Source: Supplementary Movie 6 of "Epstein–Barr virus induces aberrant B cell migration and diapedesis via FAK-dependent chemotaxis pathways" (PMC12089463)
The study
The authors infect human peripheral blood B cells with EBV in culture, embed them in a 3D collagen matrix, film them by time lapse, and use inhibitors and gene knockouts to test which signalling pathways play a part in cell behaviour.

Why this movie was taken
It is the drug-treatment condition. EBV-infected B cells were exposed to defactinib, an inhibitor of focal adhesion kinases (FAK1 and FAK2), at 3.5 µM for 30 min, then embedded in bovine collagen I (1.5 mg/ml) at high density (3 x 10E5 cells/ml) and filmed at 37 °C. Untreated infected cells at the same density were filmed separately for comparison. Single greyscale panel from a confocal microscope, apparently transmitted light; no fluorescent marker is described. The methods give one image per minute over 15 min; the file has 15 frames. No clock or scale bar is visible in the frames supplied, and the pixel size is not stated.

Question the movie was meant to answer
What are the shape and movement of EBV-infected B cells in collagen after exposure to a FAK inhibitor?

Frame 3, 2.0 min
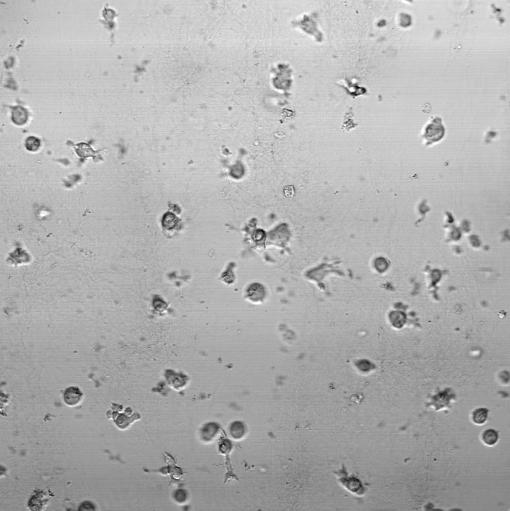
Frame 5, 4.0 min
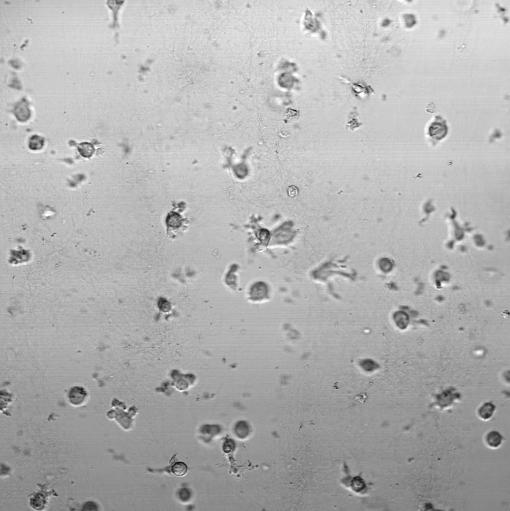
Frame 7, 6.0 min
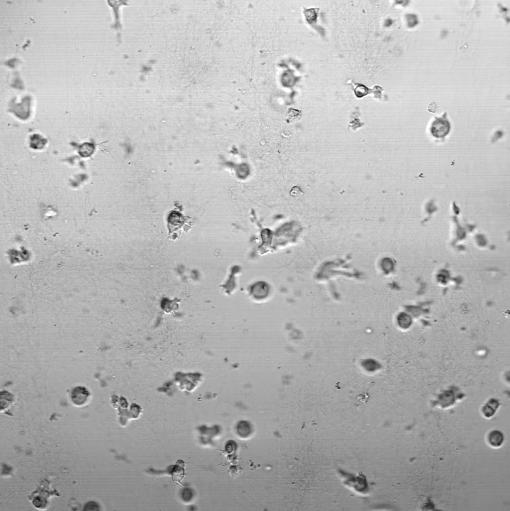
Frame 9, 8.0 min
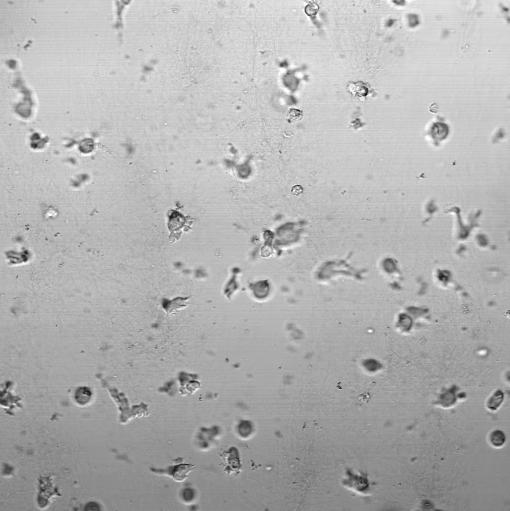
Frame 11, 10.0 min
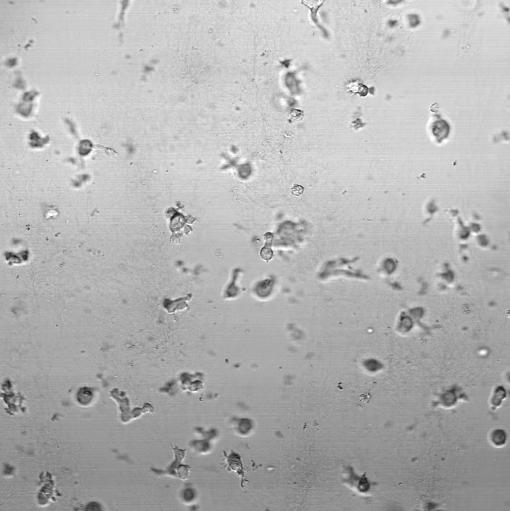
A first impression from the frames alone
Several cells move the body away from a fixed foot but do not release it. Seen: the top-left cell leaves the field but its stalk and foot remain from about 3 min to the end. The top-edge cell keeps its tail while its head advances, then turns that tail into the new front. The slender cell lengthens as its body draws away from a hooked end. Known: FAK and Pyk2 promote adhesion turnover in other cells. Inference: a shared limit could be rear release rather than protrusion, so cells stretch or reverse instead of stepping forward. This joins events that the notes treat separately. The feet could also be snagged in collagen pores, with no adhesion defect.

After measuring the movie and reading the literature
Two drug-treated B cells stretch from fixed ends
In the drug-treated film two of three named virus-infected B cells stay tied to a fixed end while their bodies pull away, but the third cell's tail moves, and a cell held by a fixed foot also appears in an undrugged film, so failed tail release is not shown to be an effect of the drug.

The test this idea needs, tail lifetime in treated against untreated infected cells, could not be done reliably: my automated count missed the visible cases. Adhesion markers and integrin blocking are not available in these films. What follows is therefore about a few cells.

After correcting a 15.6 px gel drift, 2 of the 3 named cells have a fixed end. The top-left cell's foot shifts about 3 px in ten minutes while its body goes to and past the field edge and the stalk thins. The slender cell's knob first slides about 8 px, then holds within about 3 px from frame 5 while the cell lengthens from 25 to 42 px. Debris wandered about 1.5 px or less.

The third cell does not fit. Its tail tip retracts in the first four minutes, blurs, then pushes out past its start between frames 10 and 15. That is a reversal, not a held foot.

The controls cut both ways. In uninfected, undrugged CXCL12 blasts, one cell keeps a foot fixed to 1 px for 16 frames while its body moves about 7 px. So a fixed foot does not require the drug, though that foot sits on a dark granule, the stretch is smaller, and it is one cell of another type. In untreated EBV-infected cells one stretched stalk persists beside a round cell, possibly a contact between cells, while one tracked cell releases cleanly, its rear advancing 14-22 px each minute. No named treated cell does that. The rejected count also leans towards more anchoring with drug as a share of moving windows (9 of 53 against 6 of 93), from four and five tracks.

The paper reports lost polarization, fewer motile cells (about 68% to 20%) and FAK2 at the uropod. The passages and figures examined give no tail length, lifetime or reversal; Supplementary Fig. 6 was not viewed. Transient uropod anchoring to collagen is described for T cells, and phospho-Pyk2 at uropods for neutrophil-like cells.

Best reading: ordinary rear anchoring or snagging, made conspicuous by low travel, with unstable polarity explaining the reversing cell. Seen: two fixed ends. Untested: the cause, and whether the anchor is adhesive or mechanical. A drug-induced release defect stands at about 15%.

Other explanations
1. Defactinib impairs de-adhesion at the rear (about 15%). For: two anchored treated ends; FAK2 reported at the uropod (text); the lean in the noisy count above; FAK1/PYK2 in LFA-1 de-adhesion of T cells (PMC5510181, abstract only). Against: a fixed foot occurs without drug in 1 cell; B's tail retracts and C's knob slid first; no adhesion marker.
2. Lost or unstable polarity with competing fronts and reversals (about 20% as the main cause). For: B turns its tail into a front; V-shaped and many-armed cells; the authors report lost polarization after FAK2, CDC42 or ROCK inhibition. Against: A and C are two-ended cells with thin stalks. It fits B best and can act with the main explanation.
3. Drift, focus or display artefact (about 5% for A and C). Drift was corrected. Focus changes blur B's tail in frames 6-9, so part of B's apparent shortening may be out-of-plane movement.

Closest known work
Nearest paper opened: PMC2276041 (keyword passages), T cells in 3D collagen: hand-mirror shape, uropod transiently anchored to fibres, passive detachment. Same: matrix, rear anchoring. Differs: T cells and no FAK inhibitor. Left as new: only that similar anchoring, for 10 min or more, is seen in 2 EBV-infected B cells under defactinib.
PMC2892486 (opened at keyword passages): phospho-Pyk2 at pseudopods and uropods of neutrophil-like HL-60 cells; Pyk2 siRNA reduces migration. Differs: 2D fibrinogen; no retained tail in the passages returned.
PMC5510181 (abstract in search 35, not opened): LFA-1 activates FAK1/PYK2 in T-cell de-adhesion from dendritic cells.
PMC3808352 (abstract in search, not opened): filamin-A loss gives uropod retraction defects in neutrophils.
PMC8996841 (abstract in search 31, not opened): FAK inhibition and migration in chronic lymphocytic leukaemia.
From memory, a lead only: work on Pyk2 and de-adhesion of migrating cytotoxic T cells; search 35 did not return it.

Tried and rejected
Automated count of anchored extensions (one end under 5 px, the other over 10 px, length up over 7 px, in 4 min): windows (tracks) 9 (4) treated, 6 (5) untreated EBV, 4 (4) CXCL12, 6 (5) resting, 2 (2) CD40L/IL-4; both ends moving 44 of 186 treated, 87 of 168 untreated EBV; static 81 and 24. Track counts are alike, but as a share of moving windows the treated movie is highest (9 of 53), which goes against my reading. Rejected either way: none of the events listed is A or C, windows overlap, and resting cells gave 57 of 217 both-ends-move windows, so segmentation noise is large. Automatic end-finding for A (frames 4-15) and B (frames 8-11 or 12) failed at the blank image border and was replaced by patch tracking. The patch is renewed each frame, so slow creep of a px or two could be missed.

